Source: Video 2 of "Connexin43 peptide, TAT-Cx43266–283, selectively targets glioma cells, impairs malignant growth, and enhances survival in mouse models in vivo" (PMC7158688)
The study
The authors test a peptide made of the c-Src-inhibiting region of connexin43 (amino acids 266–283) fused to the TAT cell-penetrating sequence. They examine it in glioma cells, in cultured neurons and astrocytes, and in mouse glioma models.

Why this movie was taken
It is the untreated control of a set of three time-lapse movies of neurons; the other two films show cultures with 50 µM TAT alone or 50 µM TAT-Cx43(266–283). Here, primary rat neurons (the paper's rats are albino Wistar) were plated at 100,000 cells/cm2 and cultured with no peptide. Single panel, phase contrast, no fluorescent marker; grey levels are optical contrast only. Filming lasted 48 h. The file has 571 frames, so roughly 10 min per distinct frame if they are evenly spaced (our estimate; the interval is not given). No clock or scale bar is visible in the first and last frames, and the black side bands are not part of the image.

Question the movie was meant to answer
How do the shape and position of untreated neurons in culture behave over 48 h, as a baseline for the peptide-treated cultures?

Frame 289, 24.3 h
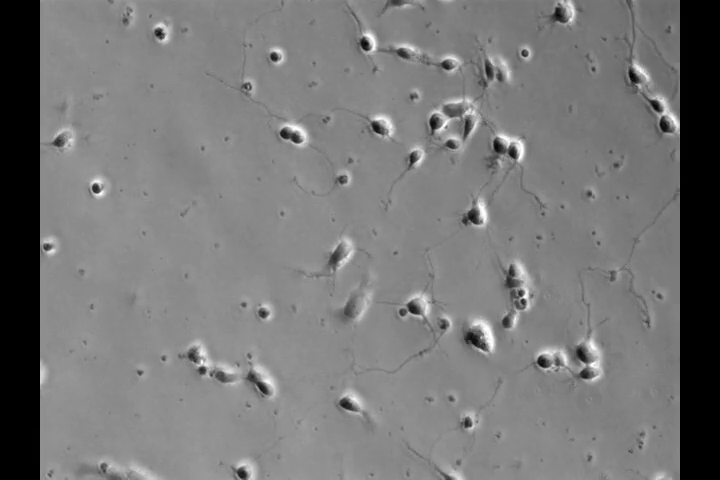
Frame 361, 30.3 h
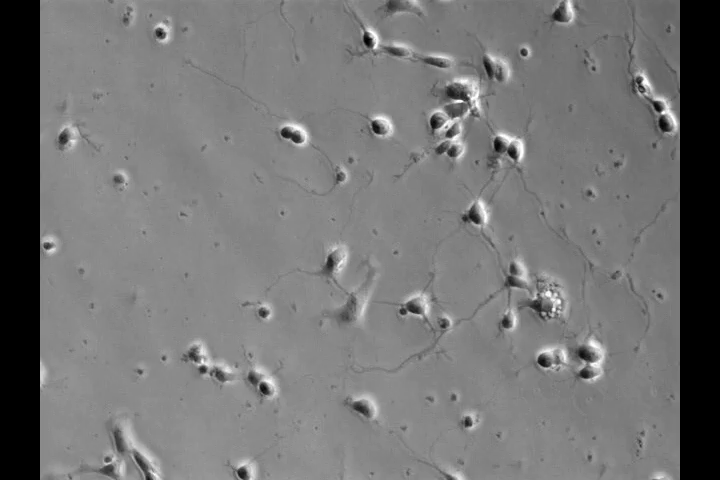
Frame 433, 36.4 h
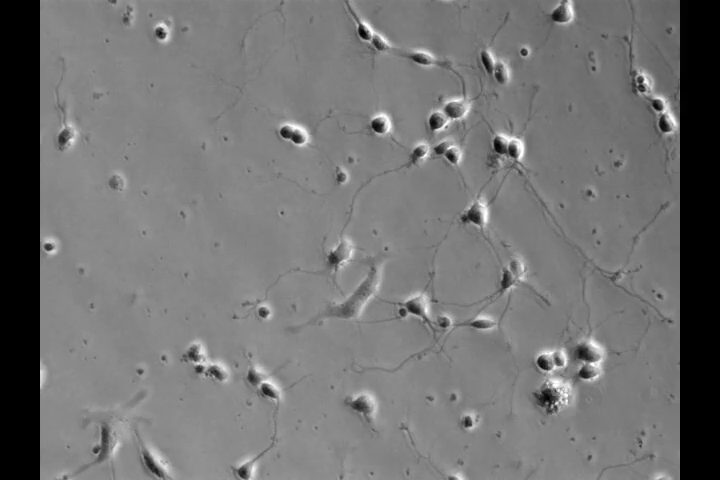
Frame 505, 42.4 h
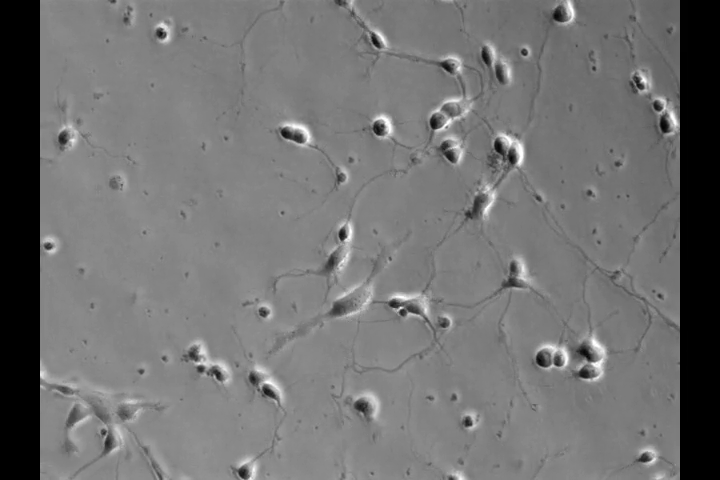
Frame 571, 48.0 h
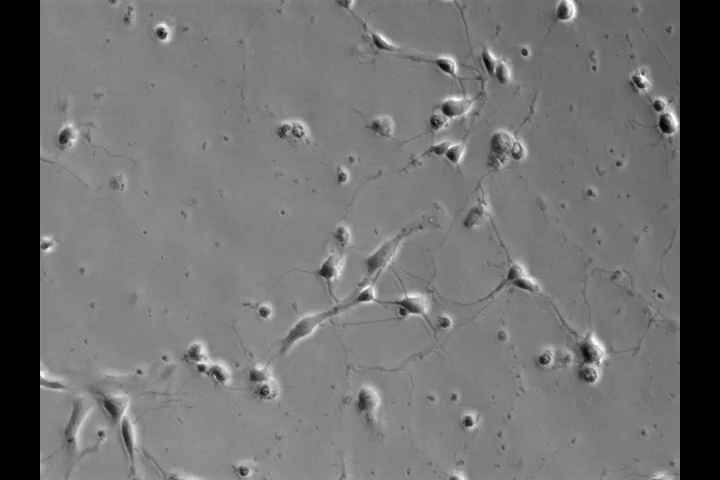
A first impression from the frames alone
Small soma travels a long way along a fibre, stops at another neuron and later degenerates. Seen: a compact soma leaves the upper cluster at about 37 h, is midway along the fibre at 38.4 h, nears the lower-left neuron at 39.7 h, and sits against it at 41-44 h. It rounds at 45.2 h and is granular by 46.6 h. The fibre behind it persists. Established: immature neurons can migrate along neurites. Inference: a neuroblast-like neuron or a progenitor used a pre-existing fibre, or its own leading process, as a track. Stopping at the target soma contrasts with the repeated crossing by the spindle cell.

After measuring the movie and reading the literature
Neuron retraces a visiting neurite towards its source
A young neuron sent its own process along the route of a thread grown earlier by another neuron, moved its cell body to that neuron in about three and a half hours, briefly sprang back, and then rounded up and probably died; cell bodies also move along fibres in the two other neuron movies.

Untested first: I did not count neurite contacts that drew no response, and phase contrast cannot show which cell owns overlapping processes. Guidance by the visiting neurite is therefore not tested.

The observation itself is real. In the untreated rat forebrain culture, a compact cell body leaves a cluster, waits by an old remnant, then runs down a curved fibre to a neuron at lower left. The kymograph is one unbroken track: 108 px between frames 453 and 495, about 3.5 h, the first 60 px in about 50 min, with a pause near the end. Full-rate frames show an attached spindle cell, and drift is under 2 px.

The fibre was made in two stages. The target neuron grew the lower part upward in frames 335-360; at 398 it joined a flat remnant left by the travelling cell. It then faded to near background at mid-path (413-425), while a growth-cone-like tip advanced from the remnant, forked near the target at 442 and arrived by about 445. Then a swelling formed ahead of the soma and the soma jumped. I read this as translocation along the cell's own leading process, on the route of another neuron's neurite. The fading also counts against continuous physical guidance.

Two corrections. The soma did not simply stop: after almost 3 h by the target it sprang back about 35 px and returned, within about 30 min. It rounded and lost contrast at frames 536-542, probably dying. Nothing ties this to arrival, and a general late wave of death is not shown either: 9 of 59 cells lost contrast late, against 9 of 60 in a similar earlier window.

Across five fibre-bound moves inspected in three movies, picked from the largest tracks, a process preceded the soma in 4 of 5 and could not be assessed in 1. The target's neurite came first in 2 of 5 (here and the peptide movie). In the TAT movie 2 of 5 moved on self-made processes. Reversal occurred in 3 of 5, collapse in 1 of 5.

The paper mentions only that motility was unchanged; Fig. 2 and Fig. S2 show fixed cells and viability. Leading process, dilation, then soma is known, as is migration along axons. This is a clear example of known migration. What remains new is two events in which a cell retraced a visiting neurite to its source; whether visits cause such moves is open.

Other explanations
1. Soma reeled in passively by the target's contracting neurite, about 8%. For: motion is towards that neurite's owner. Against: the neurite fades before the move, a new process advances first, the target stays put, and a fibre remains behind the soma. Tension was not measured.
2. Migration on a persistent foreign fibre with no own leading process, about 10%. Against: descending tip and faint gap in frames 421-426. Bundled processes cannot be separated in phase contrast.
3. Floating body or different cell, below 1%. Against: continuous attached track.
4. Identity (compatible with the best explanation): glial or oligodendrocyte progenitor rather than neuron, about 20%. For: compact spindle soma, shuttling; no marker. Against: long thin process with growth-cone-like tip.
5. Collapse caused by contact with the target, below 5%: 1 event, more than 3 h after arrival; not seen in the other 4 moves within the frames viewed.

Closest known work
Nearest, PMC3062553 (opened in passages): neurons in vitro extend a leading process, a dilation forms ahead of the nucleus, then the soma translocates. Same order here. Differs: SVZa explants in Matrigel, few cells keep trailing processes.
PMC6243072 (opened in passages): rat embryo midbrain neurons migrate closely apposed to trigeminal axons (neurophilic migration). Same: neurons moving on other neurons' fibres. Differs: marked populations on an axon tract in vivo.
PMC2766073 (abstract opening only): glia-independent chain migration of granule neurons in zebrafish.
PMC3356577 (abstract opening only): leading process first, cell body follows, in tangential migration.
Left as new: a target's neurite arrives first, the receiving cell grows a process back along its route, and the soma then moves to the sender (2 events), plus a rebound. I did not find this in the passages read or in searches 33-37, which match only titles and abstracts of open papers.

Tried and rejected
Rejected: floating body, cell swap, drift; a permanent pre-existing track; a permanent stop at the target; rarity: automatic tracking gave 4, 7 and 2 tracks with at least 40 px displacement in 40 frames in control, TAT and peptide movies, of 106, 110 and 102 tracks. These include flat cells and linking jumps; this soma was the largest at 80 px. The numbers do not test peptide effects (one field each).
Not run: a count of neurite contacts with and without response, and full-rate checks of the four other moves. Not possible from these data: process ownership, cell type, forces, death markers.
Dropped from the first version: the suggestion that the collapse belongs to a demonstrated late wave of death.

